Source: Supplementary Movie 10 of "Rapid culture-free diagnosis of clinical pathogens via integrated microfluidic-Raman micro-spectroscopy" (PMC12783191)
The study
The authors build a microfluidic device that removes salts from a liquid sample and then passes it over electrodes carrying an alternating voltage, which can exert a dielectrophoretic force on cells. They test it on bacteria and yeasts, with a view to identifying microbes in patient samples by Raman spectroscopy.

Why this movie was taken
It is one of a series testing different species under the same conditions. Here the cells are Candida glabrata, a yeast from a clinical isolate, stained with the red fluorescent dye BactoView Live Red, suspended in deionised water at about 5000 CFU/ml and pumped through the chip (200 µl/min in the Methods; the movie legend prints mL/min). Single grey-scale view of the interdigitated electrode array, seen as vertical stripes; electrodes are 20 µm wide. The paper does not say whether the light or dark stripes are metal, or which way the flow runs. The AC voltage (40 V; 100 kHz in the general protocol) is on from 5 s to 125 s. The printed clock runs from 1 to 130 s, about 1 s per frame. No scale bar.

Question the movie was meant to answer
How do the yeast cells behave at the electrode array before, during and after the voltage is applied?

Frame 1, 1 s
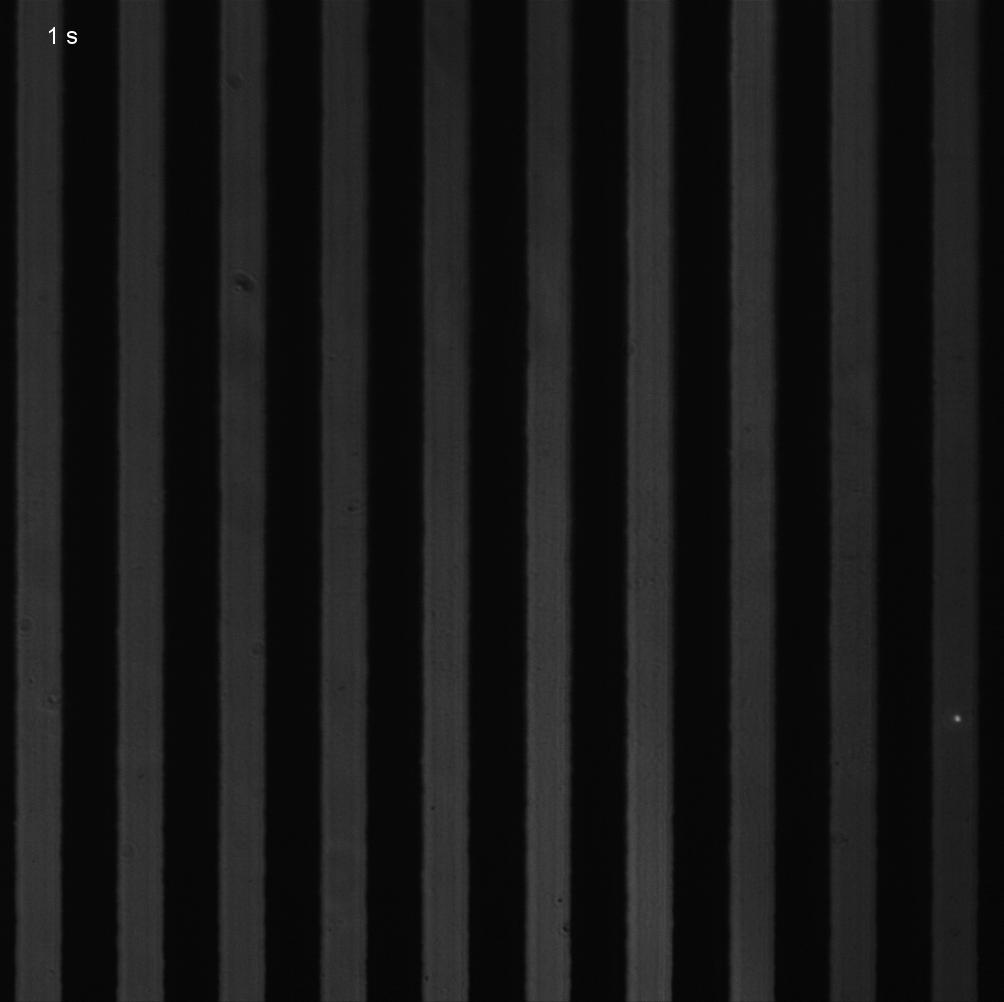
Candida glabrata is a small, oval budding yeast. Each cell has a porous wall of glucan, chitin and mannoprotein around a thin, insulating plasma membrane, which encloses an ion-rich cytoplasm. In deionised water, that makes an intact cell a conductive body in a poorly conducting medium. Near 100 kHz, the field can partly couple across the membrane and polarise the cell more strongly than the water. Other work on live yeast in deionised water found positive dielectrophoresis from about 100 kHz upward, pulling cells toward the strongest field at electrode edges, but stable trapping only from about 300 kHz in that device (PMC8001765). Dead yeast were attracted too, so capture alone would not prove that a cell is alive. The experiment tests whether the pull holds passing cells against the drag of the flow, and whether they leave once it stops.

At 1 s the voltage is off, so only flow, gravity and adhesion should act on the cells. The array is almost empty: one compact bright spot lies within a lighter stripe near one side of the field, probably a stained yeast cell or small clump, and no cells line the stripe edges. Its round, unstreaked form suggests it is stuck or slow, though one frame cannot show this. At 5000 CFU/ml and 200 µl/min, only about 17 colony-forming units enter the whole chip each second, so sparseness is expected.

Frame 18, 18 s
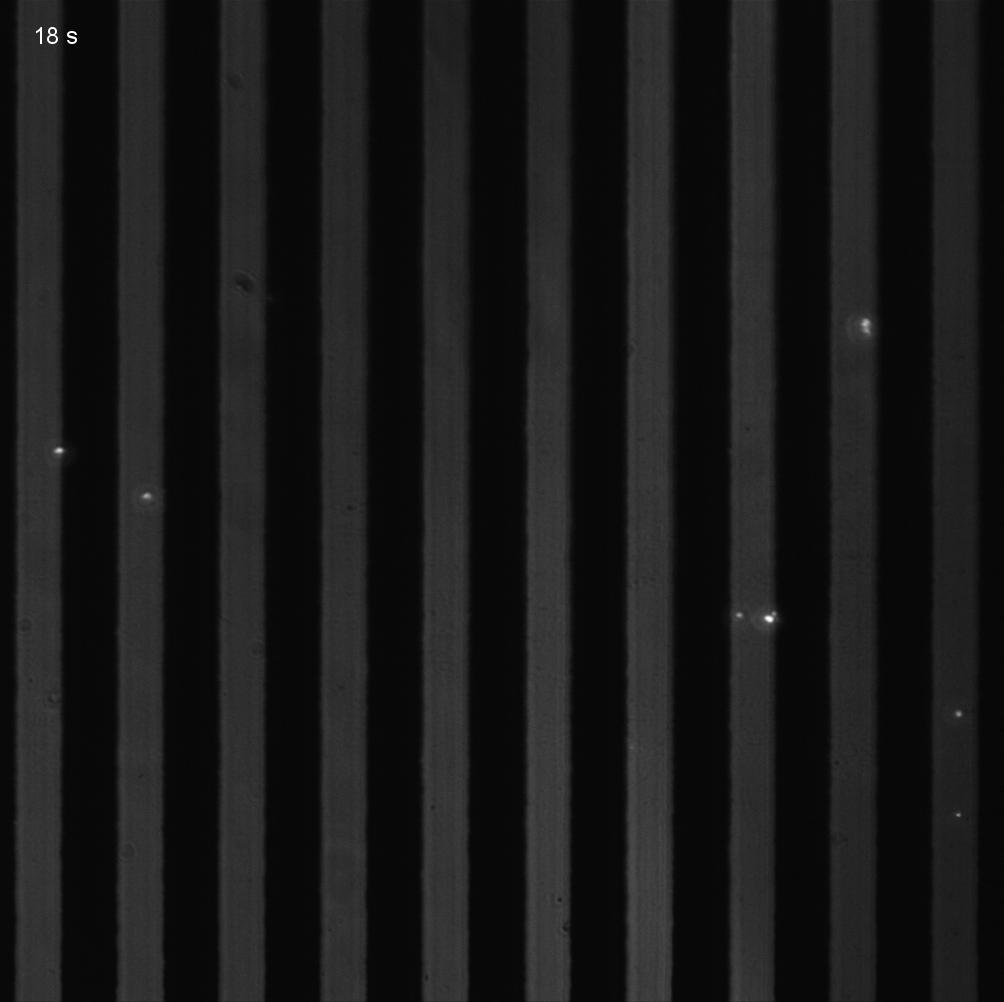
The yeast begin to be held on the array within about a second of the voltage coming on at 5 s, as expected if the field pulls polarised cells against the flow. No new cell has settled by 5 s, but at 6 s one bright and one fainter cell or clump sit near opposite edges of the same lighter stripe, staying there through 18 s. A faint particle joins the bright one by 12 s, perhaps through attraction between field-induced dipoles. A lobed clump or budding cell is caught near another edge by 14 s, and two more follow by 17 s, one well inside its stripe. The favoured edges fit positive dielectrophoresis, where the field gradient is steepest, though arrivals are few.

The spot seen at 1 s does not move until the voltage arrives, supporting prior adhesion, but it is nudged at 6 s and creeps about a tenth of a stripe width by 16 s, so its attachment is not rigid and electrical forces or field-driven flow reach it. A fainter particle that appears on its stripe at 11 s slides along the midline toward it in steps, about one and a half stripe widths by 17 s, so it is only loosely held; drag from the flow or weak field forces could both move it.

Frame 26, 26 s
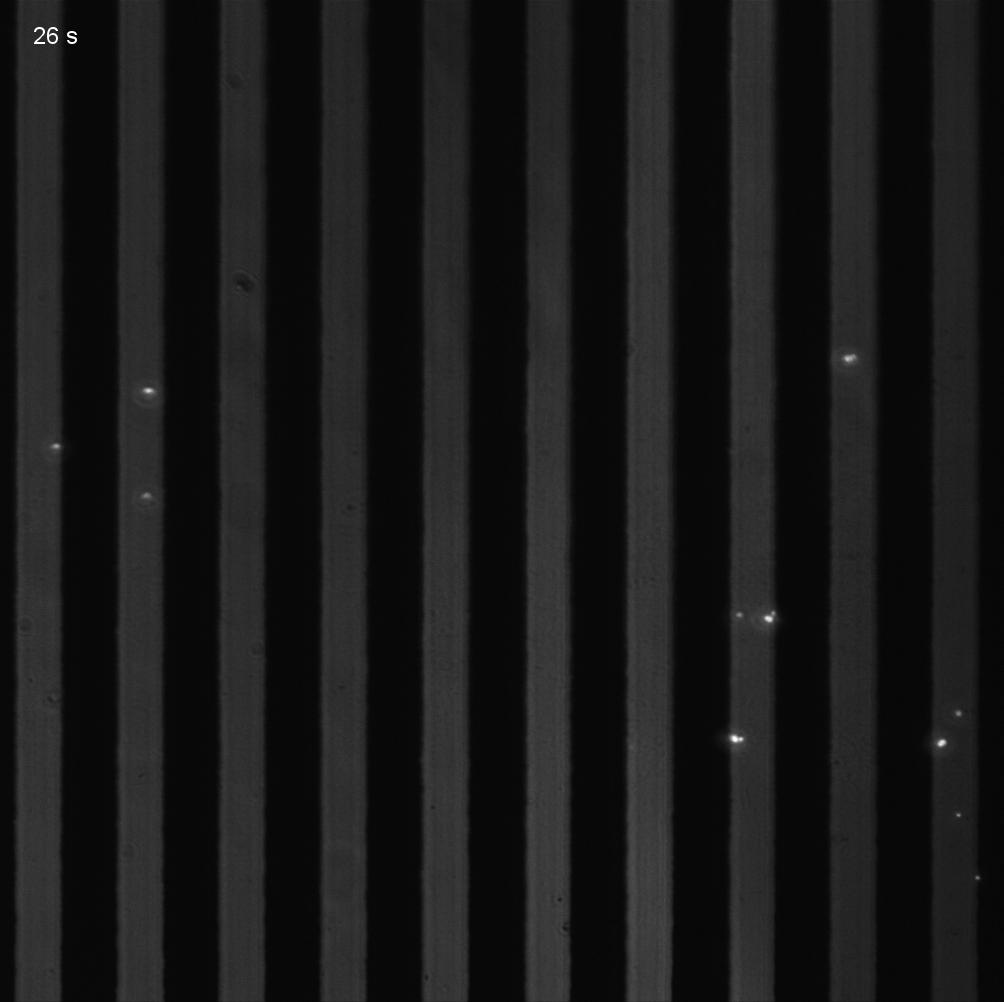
The voltage keeps capturing yeast, and none of the cells already held is lost. Two more are in place by 21 s, one at a stripe edge and one inside its stripe; a bright elongated cell or small clump stops at another edge by 23 s, and a small faint particle is at an edge by 26 s. These must be arrivals, because budding takes an hour or more. Edge preference still fits positive dielectrophoresis, but cells inside stripes suggest that adhesion, or settling away from the field maximum, also holds some.

Capture does not mean rigid attachment. The two-lobed cell or clump steps abruptly along its stripe and inward from the edge by 21 s, partly returns toward the edge by 22 s, pauses, then moves inward again by 26 s. Its lobes swing from lying along the stripe to lying across it, probably through competing drag and electrical torque on an elongated mother–bud pair or doublet. The faint particle that earlier crept along its stripe has stopped, so it too now seems held.

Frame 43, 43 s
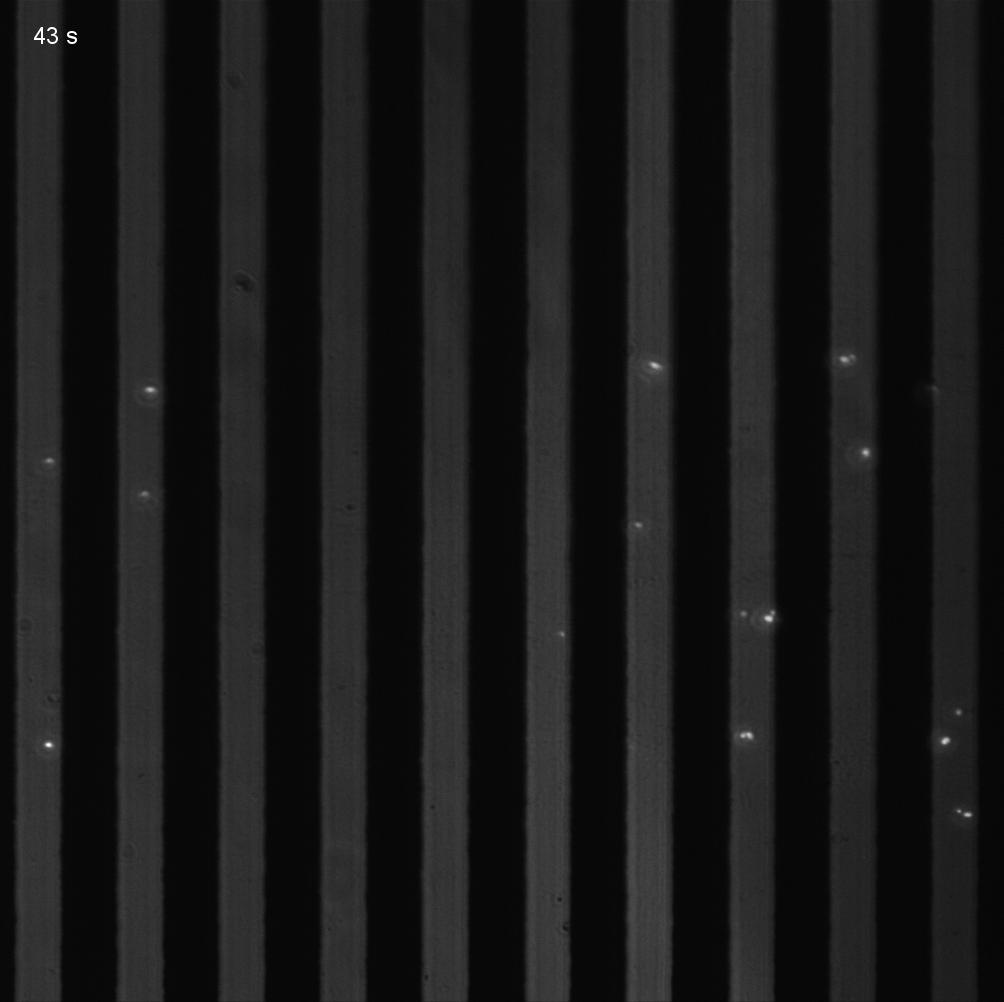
The field goes on gathering yeast faster than the array loses them. Six or seven more cells or small clumps stop here: faint ones at stripe edges by 30 s, two bright ones by 37 s and an elongated one by 40 s. One blurred arrival, present at a stripe edge from 33 s, may sit higher in the channel or be partly hidden over the neighbouring dark stripe. The weak particle held at an edge at 26 s is gone at 27 s, just as a brighter partner appears beside a nearby faint particle; the partner is about three times brighter, so it is more likely a new arrival than the same particle relocated, unless the edge had masked part of it.

This pair, like two other doublets, lies across its stripe. In interdigitated arrays the field runs mainly that way, so induced dipoles probably align the cells and draw them together.

Three cells or clumps also shift inward from edges, two at 30 s and one abruptly between 42 and 43 s, then stay. Edge trapping alone does not explain this; drag, field-driven fluid motion or a broader trapping zone may contribute. Most others stay put, so holding strength varies between cells.

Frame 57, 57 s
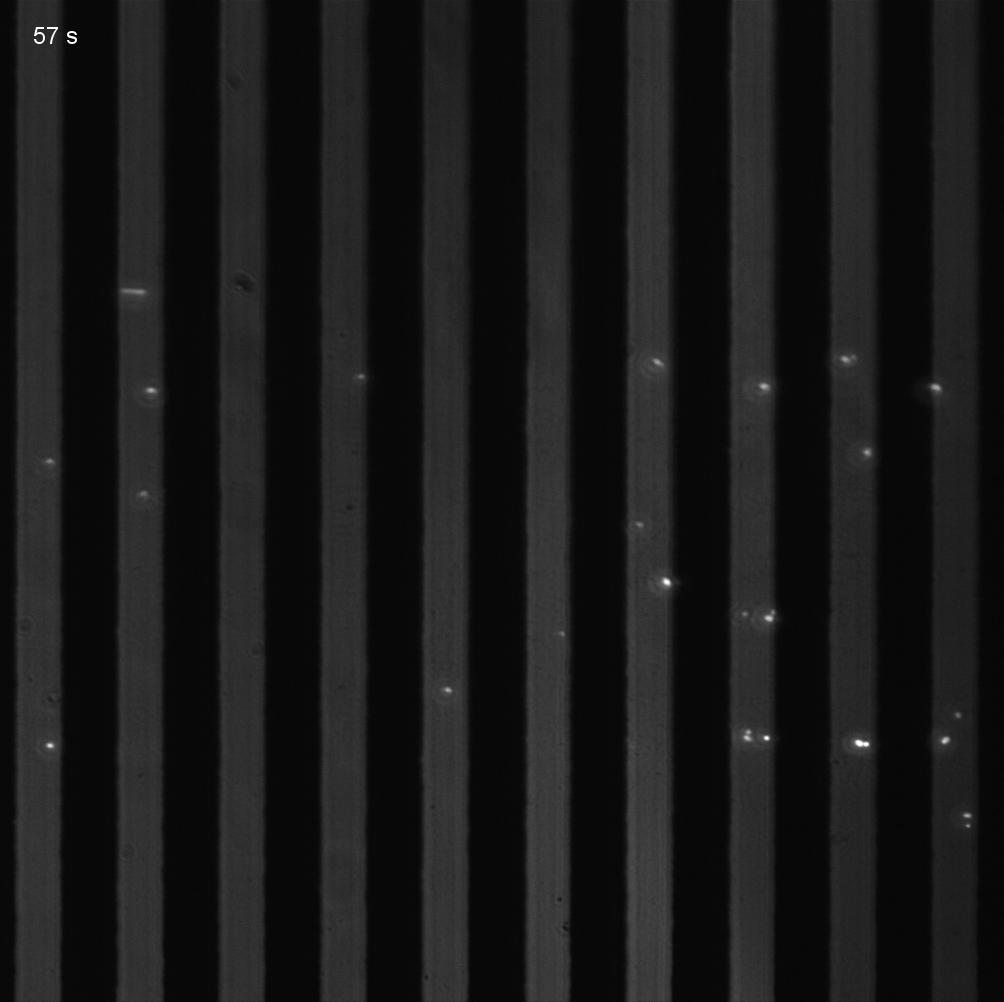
The field is still adding yeast at about the earlier rate, and no captured cell leaves. Six more cells or small clumps stop here: two by 45 s, two by 48 s, a bright doublet by 52 s and a bright cell near an edge by 55 s. One of the first drifts along its stripe, about half a stripe width, before settling, so stopping can be gradual. The blurred arrival becomes about five times brighter by 49 s as it shifts slightly inward from its edge, having probably gained a partner or come out from where the dark stripe partly hid it.

By 48 s one newcomer sits beside a captured doublet, which has turned from across its stripe to along it; a second doublet turns similarly without a visible neighbour. My cross-stripe alignment explanation is therefore too simple: local field distortion, drag or a wall contact may set orientation.

At 57 s a cell moving during the exposure leaves a short streak across its stripe. Dielectrophoretic attraction, field-driven flow or shaking of a loosely held cell could each do this, and one streak gives no direction of flow.

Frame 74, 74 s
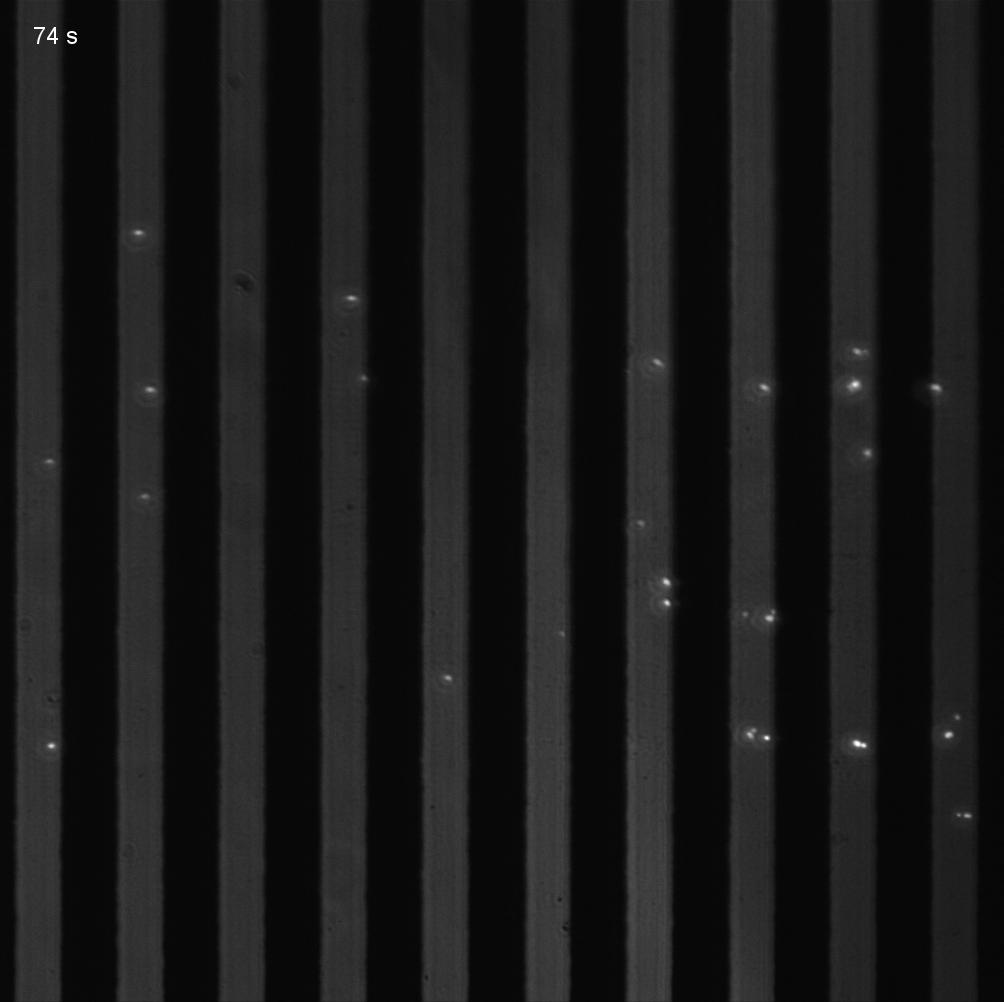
The yeast cell that streaked at 57 s is captured but mobile. It stays on the same stripe for the whole interval. Until 65 s it alternates between a compact spot and a cross-stripe streak; afterwards it stays mostly compact, as if its holding were firming. It also creeps along the stripe, mainly in two bursts, at 58–61 s and 71–74 s, each covering more than half a stripe width in the same direction. It is probably being shaken or circulated by field-driven fluid motion while only loosely held, and the one-way creep suggests drag along the stripe.

Between 59 and 60 s three other held cells or clumps also jump, in different directions, so a brief disturbance of flow or field may have reached several traps at once.

No held cell leaves, but capture is slower. A bright neighbour appears beside an edge-held cell by 66 s, and two more cells or clumps stop on other stripes by 73 s. Chance could explain so few. The edge pair keeps its gap, possibly because side-by-side dipoles repel; separation of an unresolved clump could also have produced it.

One doublet swings from lying along its stripe to across it by 65 s and stays so, which again favours dipole alignment, though local conditions evidently modify it.

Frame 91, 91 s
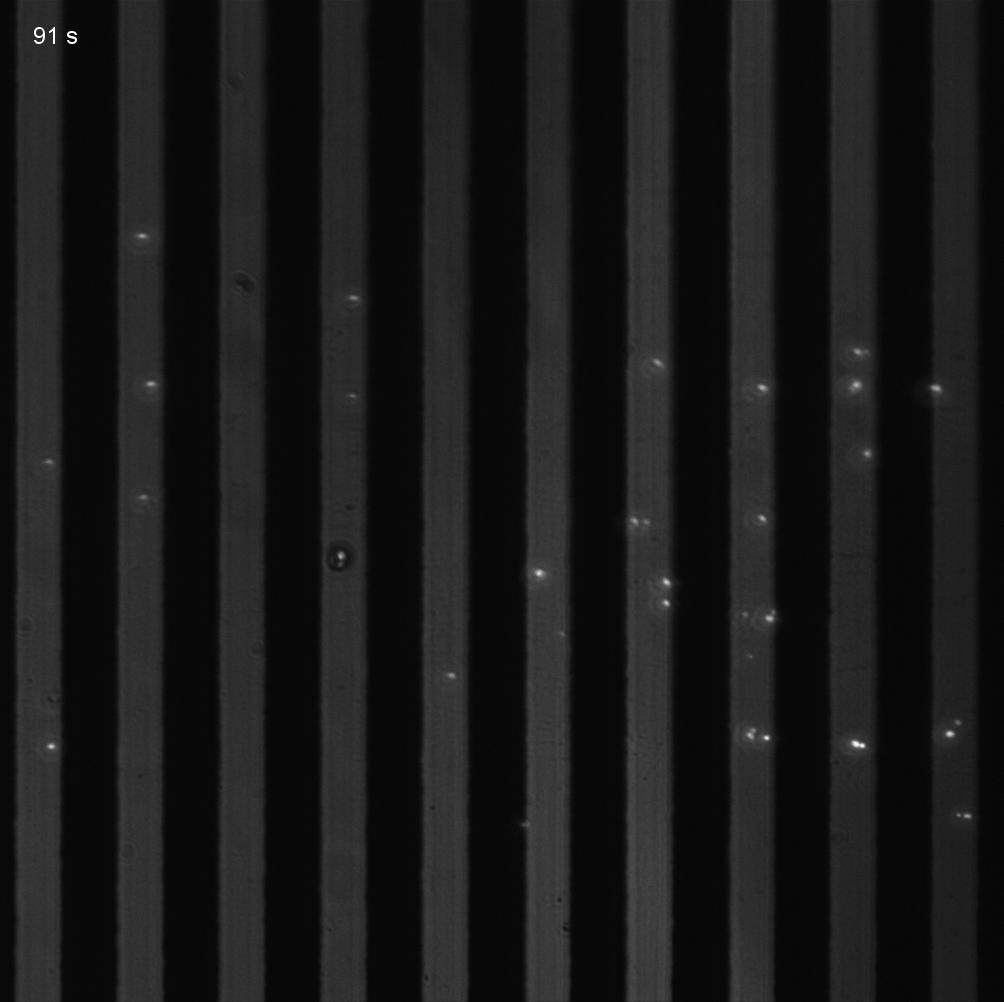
The field still gathers and holds yeast: none of the captured cells or particles leaves, and five more stop here. A bright cell lodges at a stripe edge by 77 s, then shifts slightly inward by 80 s; another bright and a faint one stop by 83 s, a partner joins a faint particle by 85 s, and a faint one reaches an edge by 88 s. The slower capture in the previous interval was therefore probably chance variation in a sparse supply.

The new pair lies across its stripe, again as expected if induced dipoles draw neighbours together along the field. Holding remains loose for some: one faint particle leaves its edge by 80 s, moving inward and along the stripe, while a bright cell on another stripe moves inward by 80 s and returns by 88 s. Fluctuating drag or field-driven flow could do this.

A larger, dark-rimmed body with a bright centre, stationary from 80 s, may be a bubble or debris rather than a yeast cell.

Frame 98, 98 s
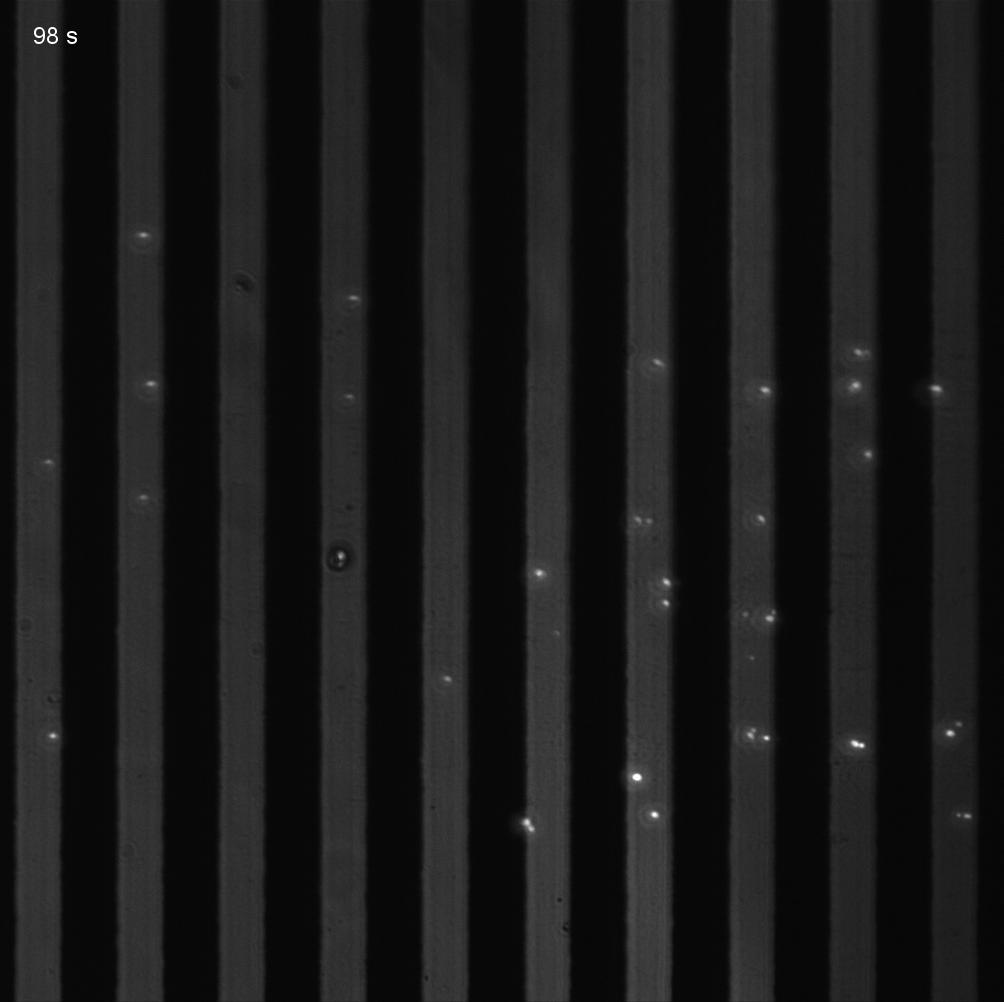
The voltage still brings yeast onto the array and no held cell leaves, but this time the arrivals are bunched. None comes until 96 s; by 97 s a bright cell or small clump joins the faint particle held at an edge, and by 98 s two bright cells appear on the next stripe, one near its edge and one well inside. Uneven supply, or a clump breaking up upstream, could explain this. The last two are compact and unstreaked but seen only once, so capture is not yet certain. The new edge cluster lies obliquely, so dipole attraction may have drawn the cells together without fully aligning them with the field.

Some held cells still creep. One edge cell slides along its stripe by 95 s, while a cell on another stripe moves a little the opposite way and inward by 97 s. Uniform drag cannot push cells in opposite directions, so local field-driven flow or uneven surface holding is more likely.

